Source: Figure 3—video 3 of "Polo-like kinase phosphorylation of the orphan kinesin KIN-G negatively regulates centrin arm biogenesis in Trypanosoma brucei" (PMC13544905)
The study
The authors ask whether the Polo-like kinase TbPLK phosphorylates KIN-G, a microtubule motor protein, and whether phosphorylation at particular residues affects KIN-G's activity and its role in the parasite.

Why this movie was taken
It is one of a set comparing wild-type KIN-G with point mutants in a cell-free assay. Here the protein is KIN-G T301A (label "T301A"): Thr301, in a microtubule-binding motif of the motor domain, is changed to alanine so that it cannot be phosphorylated. Purified recombinant protein was settled on a glass coverslip in a flow chamber, then rhodamine-labelled, Taxol-stabilised microtubules made from porcine brain tubulin (red) were added with ATP. KIN-G itself is not labelled. Single panel, confocal microscope, one image every 5 s; the printed clock runs from 02:00 to 07:00 (read as min:s), imaging having begun about 2 min after microtubules were added. The caption gives a 10 µm scale bar, but none is evident in the two frames seen.

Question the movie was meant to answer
Do microtubules bind to a surface coated with this mutant, and do bound microtubules move?

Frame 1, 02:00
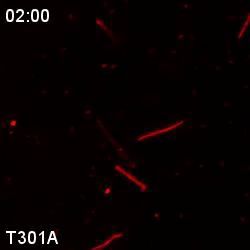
Surface-held KIN-G T301A has probably begun capturing microtubules: several rhodamine-labelled filaments already lie sharp along their length in the plane of the glass. A single frame cannot separate motor binding from nonspecific sticking, or show movement.

In this gliding assay, kinesins are anchored to the coverslip and their motor domains grip tubulin. ATP binding and hydrolysis drive cycles of attachment, stepping and release, and because the motors are fixed, the microtubule slides instead. Taxol stops the filaments growing or shrinking much, so displacement of a whole filament would report motor force rather than polymer dynamics. KIN-G is unlabelled and therefore inferred, and filament polarity is unmarked.

In the trypanosome, phosphate on Thr301 would add negative charge at the microtubule-binding surface, which could weaken its hold on acidic tubulin. Alanine prevents that modification, so the test is whether the substituted motor still binds and drives gliding.

One long filament near the centre is faint and diffuse, and another, near the top, fades toward one end; they probably lie partly above the focal plane, not yet fully captured. One filament at the lower edge is bent, perhaps held at several points. The compact spots are probably short fragments or tubulin aggregates.

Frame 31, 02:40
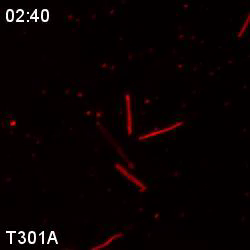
KIN-G T301A is probably now working as a motor. One microtubule, probably the one that faded toward one end before, came sharp along its length by 02:05, as if its raised end had been captured. It then slid lengthwise, same end first, by almost two body lengths by 02:40. Its length held steady, so this is transport, not polymerisation. It kept following its own axis while gradually turning, as expected if the free tip wavers before meeting each new motor; flow would more likely sweep it sideways.

Neighbouring filaments stayed put. They may be gripped by inactive or opposing motors, or stuck to the glass. Two short pieces showed up briefly and were gone by the next images, probably fragments touching down without lasting capture.

The faint central filament also kept its place, so contrary to the earlier note it is probably tethered. Losing Thr301 therefore does not appear to abolish binding or gliding, though one mover says little about efficiency.

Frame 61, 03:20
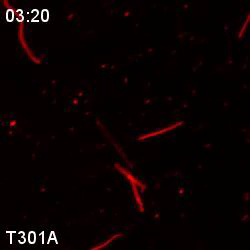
KIN-G T301A is now driving two microtubules, so the gliding seen earlier was not a single oddity. The first mover kept the same end leading and advanced nearly two more body lengths, with little change in length. By 03:00 its tip had reached a stationary filament, and it then crossed without stalling or dragging that filament along. Motors beyond the crossing probably took hold of the tip while those behind kept pushing. It ran somewhat slower after about 02:50, though coarse sampling limits how much to read into that.

A second, longer microtubule slid in at the upper left edge by 02:50, at a broadly similar speed. Its tip swung into a curve and the rest followed the same track, as expected when successive surface motors guide a flexible filament. Both headed roughly the same way, but flow would not readily explain this curved path beside unmoved neighbours.

Those neighbours, including the faint filament, remain bound but idle, so binding does not guarantee transport here.

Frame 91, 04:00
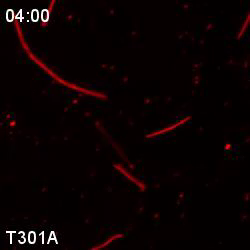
Surface-held KIN-G T301A is now moving several microtubules in different directions, which argues strongly against flow. The first mover pulled free of its crossing by 03:30, leaving the crossed filament in place, then slid out past the lower edge. The long curved microtubule advanced at nearly the same steady speed despite its greater length, as expected when many motors push against little drag. Its tip kinked sideways at 03:50 and had swung back by 04:00, probably as a free tip searching for the next motors.

A third microtubule entered from the top by 03:45, heading down and leftward, across the long one's course.

The filament right of centre, idle in earlier notes, began creeping lengthwise after 03:30 toward the upper right, several-fold slower than the long one, at constant length. Its grip was therefore not permanent; perhaps a tether or opposing motor let go while others still drag on it. The remaining filaments stayed bound and still.

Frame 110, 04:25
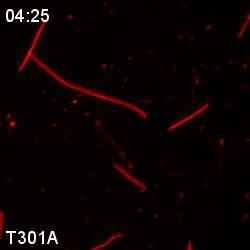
Surface-held KIN-G T301A is now pushing two moving microtubules past each other, with neither giving way. The third microtubule slid down and leftward, met the rear of the long one at 04:15 and had crossed it by 04:20, with no clear slowing or bending. The long filament kept advancing along its own curved track, and its tail had just about reached the crossing by 04:25. Each is presumably held by its own set of motors, so a crossing costs the tip only a brief gap in its grip.

The filament right of centre sped up to about half the long one's pace, at nearly constant length, and turned slightly upward. Probably more motors engaged, or remaining drag eased.

By 04:20 another microtubule was advancing upward along the left edge, and a tip appeared at the lower edge by 04:25, too late to judge its motion. The faint filament and other stationary ones stayed bound, so transport remains uneven.

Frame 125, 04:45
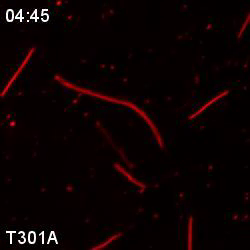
Surface-held KIN-G T301A keeps up steady transport, and the two crossing microtubules have separated cleanly. By 04:30 the long one's tail was clear of the third, and both continued on their own headings at similar speeds, so they neither bundled nor dragged each other. The third reached the left edge by 04:45.

The long microtubule's tip bent progressively downward while its body followed the same track and its length held. Each newly gripped stretch of tip probably sets the path for the rest, as a thermally bent free end is caught by the next motors.

The filament right of centre now runs at about two-thirds of the long one's pace, fitting further motor engagement or less drag. The lower-edge arrival is confirmed as a mover: it slid upward at ordinary gliding pace until 04:35, then slowed and had almost stopped by 04:40, perhaps at inactive motors. The left-edge microtubule was gone by 04:30, having left the field or detached. The remaining filaments, including the faint one, stayed bound without net travel.

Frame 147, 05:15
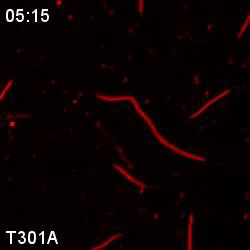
Surface-held KIN-G T301A now shows its force by buckling the long microtubule. Its tip turned outward again, bending the filament into an S. After about 05:10 the front slowed to roughly half its earlier pace while the tail kept coming, and by 05:15 a mid-body bend had sharpened into a kink at little-changed overall length. Front motors probably resisted or held the filament while rear ones pushed; a milder kink at 04:50 had relaxed by 05:00. The tail also hooked briefly at 05:05 beside a fixed spot, perhaps a passing snag, then came clear.

The third microtubule kept sliding out past the left edge, more unevenly than before. In contrast, the filament right of centre slid no farther than a trace after 04:45, so its earlier acceleration ended abruptly, and the lower-edge arrival barely creeps. Both remain bound, suggesting that inactive or opposing motors, or sticking to the glass, can arrest transport.

New filaments appeared at the top and, faintly, at the left edge by 05:15, too late to judge motion. The other stationary filaments stayed put.

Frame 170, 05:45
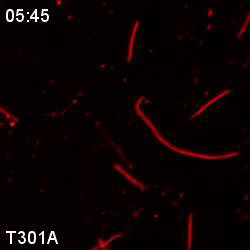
Surface-held KIN-G T301A has lost its grip on the long microtubule's rear while still driving its front. Until 05:30 the tail advanced faster than the slowed front, tightening the buckle. By 05:35 the tail had snapped sideways, moving farther than gliding would carry it in 5 s, so this was probably elastic recoil after rear motors let go. The tail then swung around a bend that stayed nearly fixed on the glass as filament slid through, probably marking the last motors holding it. The front roughly regained its earlier pace after 05:30, perhaps because a resisting motor released. Overall length held.

The top arrival is confirmed as a mover: it slid fully into view at a comparable average pace, its tip veering slightly. The faint left-edge filament slid rightward along its axis, slowly at first and then nearly as fast as the others, so even a dim, loosely held filament is driven. The third microtubule had left by 05:30, and another entered at the left edge by 05:40. At the lower edge a new tip had come up across the bent, stationary filament by 05:45. The filament right of centre and lower-edge arrival are essentially arrested, yet still bound.

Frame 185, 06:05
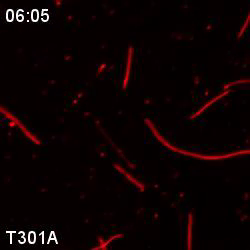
Surface-held KIN-G T301A has recaptured the long microtubule's path: by 05:50 the hooked tail had been drawn straight through its bend, supporting the idea that motors there and ahead still held the filament. The tail then followed the body at a steady pace, and the front left past the right edge by 05:55.

The top arrival shows transport failing. It advanced steadily until 05:55, its tip curving left; by 06:00 the tip had swung back straight, as if a motor released it, and the filament then nearly stalled, probably held by inactive motors or glass.

The left-edge entrant is now a clear mover, sliding down and rightward at a pace similar to the top arrival's before it slowed. The faint filament near it vanished by 05:55, probably detaching, as expected if loosely held.

A curved microtubule appeared at the right edge by 06:05. Its length exceeds what usual gliding would bring in over 5 s, so it probably landed from solution. The others stayed bound and still.

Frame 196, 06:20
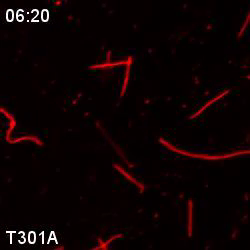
Surface-held KIN-G T301A is restarting some stalled microtubules while buckling another. The left-edge entrant's tip almost stopped after 06:05, yet filament kept arriving behind it, so by 06:10 the body had folded beside a fixed spot and the bend grew through 06:20. Inactive motors or glass probably hold the front against rear motors that still push.

The top arrival barely moved until 06:15, then advanced again by 06:20; the lower-edge arrival crept until 06:15, then slid upward at ordinary gliding pace over the same 5 s. Their arrest was therefore reversible, probably ending as a resisting attachment let go.

A microtubule lay whole beside the top arrival by 06:10, far from any edge and where only a short piece had shown at 06:05, so it almost certainly landed from solution, perhaps touching down by one part first. It slid lengthwise toward that neighbour, reaching its rear by 06:15 and starting across it by 06:20: fresh capture leads quickly to transport. The curved right-edge filament also glided out almost completely, while the long one's tail followed its track steadily. The filament right of centre and the faint one stayed bound.

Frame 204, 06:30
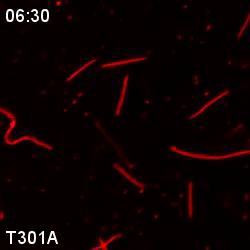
Surface-held KIN-G T301A has turned the restarts at 06:20 into sustained transport, so those releases were not isolated jerks. The top arrival slid downward and the lower-edge arrival upward at similar rates, with lengths held. The newly landed microtubule crossed the top arrival's rear and was clear by 06:30, again without either dragging the other.

The left-edge entrant's front also moved again, at an even rate somewhat below that of the free gliders, while its fold stayed nearly in place and grew only a little. The front attachment probably yielded, letting leading motors draw filament through the bend almost as fast as rear motors feed it.

Another microtubule probably was captured from solution: a diffuse filament beside the landed one at 06:25 lay sharp along its length by 06:30, too late to judge gliding. A hazy shape at the right may be one still floating above the motors. The long filament's tail followed its track; the filament right of centre and the faint one stayed bound.

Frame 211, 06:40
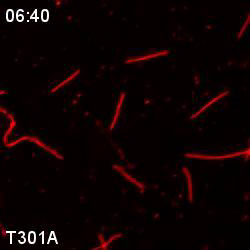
Surface-held KIN-G T301A has converted the latest capture into transport. The microtubule that settled by 06:30 now slides down and leftward at constant length, while the earlier-landed one heads rightward at a steady, broadly similar pace. Motors on one surface drive them apart, again arguing against flow; each probably follows its own polarity.

The restarts are not equally durable. The top arrival kept advancing, its tip nearing the faint tethered filament by 06:40. The lower-edge arrival moved well until 06:35, then slowed sharply as its tip bent left, so some resistance has probably returned.

The left-edge entrant's front sped up after 06:35 while its fold stayed nearly in place, supporting the idea that leading motors pull filament through about as fast as rear ones feed it. The long tail followed its track steadily. The hazy shape at the right vanished by 06:35, apparently uncaptured. A new tip appeared at the left edge by 06:40; the filament right of centre stayed arrested.

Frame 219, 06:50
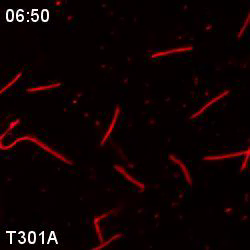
Surface-held KIN-G T301A has pushed the left-edge entrant's rear free into view. By 06:45 its tail had swung from the edge toward the upper right, pivoting about the fixed spot, too abruptly for gliding. By 06:50 the tail was being drawn through that spot faster than the front advanced, so the loop bulged outward. Motors near the spot probably still outpace those ahead.

The recently captured microtubule slid on but rotated between 06:45 and 06:50, its front swinging while its tail kept to its track. Such swivelling suggests few motors held it, mostly toward the rear.

The top arrival's tip met the faint tethered filament and was across it by 06:50 without dragging it. The lower-edge arrival kept gliding along a curve, so the resistance inferred at 06:40 was brief. The earlier-landed microtubule also advanced, the new left-edge tip is a mover, and another tip came in at the right edge across the long one's tail.

The filament stalled across the bent lower-edge one since about 05:45 restarted, moving up at ordinary pace. By 06:50 it showed a sharp corner with a fading arm too long for gliding to explain, probably a raised section settling or another filament landing. The filament right of centre stayed arrested.

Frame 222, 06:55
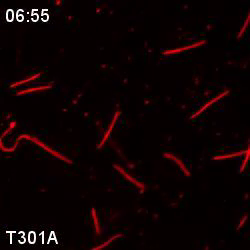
Surface-held KIN-G T301A now drives neighbouring microtubules past each other in opposite directions. The new left-edge mover slid rightward, turning toward horizontal as its tail came into view, while the recently captured microtubule slid leftward beside it at about half the pace. They did not bundle, so each probably follows its own polarity on the shared motors.

The left-edge entrant's front stopped again while its tail was drawn back to the fixed spot, deepening the loop and sharpening its bend. Rear motors probably still feed filament against a front held by inactive motors or glass.

The lower-edge filament is now a short, straight mover with its tail free, and the fading arm has dimmed to a trace. The arm was therefore probably another filament that was not yet firmly captured, though breakage at the corner is possible.

The earlier-landed microtubule, top arrival, lower-edge arrival and long tail kept gliding; the filament right of centre stayed arrested. A short piece appeared near the right edge, too late to judge.

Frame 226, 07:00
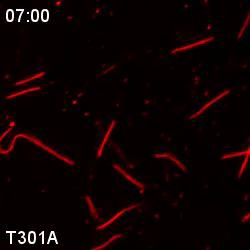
Surface-held KIN-G T301A is still capturing and driving microtubules as the recording ends. A new filament lies near the lower edge, sharp except for a fading far end. Only a hazy trace showed there 5 s earlier and it is too far in to have glided there, so it probably landed from solution, perhaps the filament whose raised arm showed at 06:50, and is not yet gripped at that end. A faint short piece in the upper centre may be another touching down.

The left-edge neighbours kept opposite headings, but while the leftward one held its pace the rightward one slowed to a fraction of its own, so pace varies with local attachment. The buckled entrant's front crept forward; its tail hardly moved and still ends at the fixed spot, so that spot may be a lasting anchor.

At the right edge, the filament crossing the long microtubule's departing tail edged farther downward. The short lower-edge mover, top arrival and lower-edge arrival also advanced, while the filament right of centre and several others stayed bound.

Losing phosphorylatable Thr301 therefore leaves binding and gliding intact here; comparing efficiency needs matched wild-type measurements.

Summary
KIN-G T301A, presumably held on the glass, appears to grip rhodamine-labelled microtubules and use ATP to slide them, since Taxol-stabilised filaments moved lengthwise without changing length. At 02:00 several were already bound. One slid away by 02:40, and a second, longer one by 03:20. By 04:00 filaments were moving in different directions, which argues against flow, and at 04:15–04:25 two crossed without bundling.

Transport was uneven. The filament right of centre was idle until 03:30, glided, and then stopped soon after 04:45. The long microtubule buckled at 05:15, and its tail snapped aside at 05:35 before being drawn straight. The top and lower-edge arrivals stalled, then resumed by 06:20; another filament sat stalled across the bent lower-edge one from about 05:45 and restarted by 06:45. Probably active motors pulled against inactive motors, opposing motors or sticky glass.

Lasting captures from solution were seen from about 06:05, and some soon glided, so the filaments in view more than doubled. By 07:00 many were moving, while a few, including the one below centre and the one at the upper right, had stayed bound and still throughout.

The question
Yes: microtubules bind to the T301A surface, and many bound ones move. Filaments stay in focus for minutes (02:00 to 07:00), and gliding is clear at 02:40, 04:25 and 06:40–07:00, with constant length, varied headings and smooth curved tracks. The movie therefore answers both parts clearly at a qualitative level, and phosphorylatable Thr301 is not required for either activity in this assay.

The companion movies support this. Wild-type KIN-G likewise holds and slides many filaments, whereas on the phosphomimetic T301D surface filaments appear only briefly and are not retained. That makes bare glass stickiness an unlikely explanation for most of the binding here, and fits the idea that a negative charge at residue 301 weakens microtubule binding. Gliding by wild-type KIN-G is known to depend on ATP (PMC11633155).

How well the mutant works is only partly answered. Some binding could be nonspecific, KIN-G is unlabelled, and this movie has no motor-free or ATP-free control. Without a visible scale or matched motor densities, absolute speed and efficiency cannot be compared rigorously with wild type.

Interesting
1. Single filaments switched between arrest and gliding (right of centre, 03:30–04:50; two restarts at 06:20, one by 06:45). Inactive or autoinhibited motors may act as brakes. The switching is clear, the cause uncertain. Wild-type surfaces also carry filaments that stay still for minutes, so arrest is not peculiar to T301A. Varying motor density, glass blocking and removal of inactive motors would test it.

2. Microtubules buckled where their fronts stalled (05:15, 06:10–07:00), one beside a fixed bright spot where its tail still ended at 07:00. Rear motors probably produce substantial compressive force against a local anchor. I am confident of the buckling, less so of the anchor. Labelled KIN-G would show whether motor clusters sit there, and optical trapping would measure force.

3. The tracked movers kept one end leading, without obvious reversals, even when neighbours slid oppositely (06:55). Wild-type KIN-G walks toward plus ends (PMC11633155), so the leading ends here are presumably minus ends, but polarity is unmarked and 5 s sampling could miss brief reversals. Polarity-marked microtubules and faster imaging would show whether T301A keeps that direction.

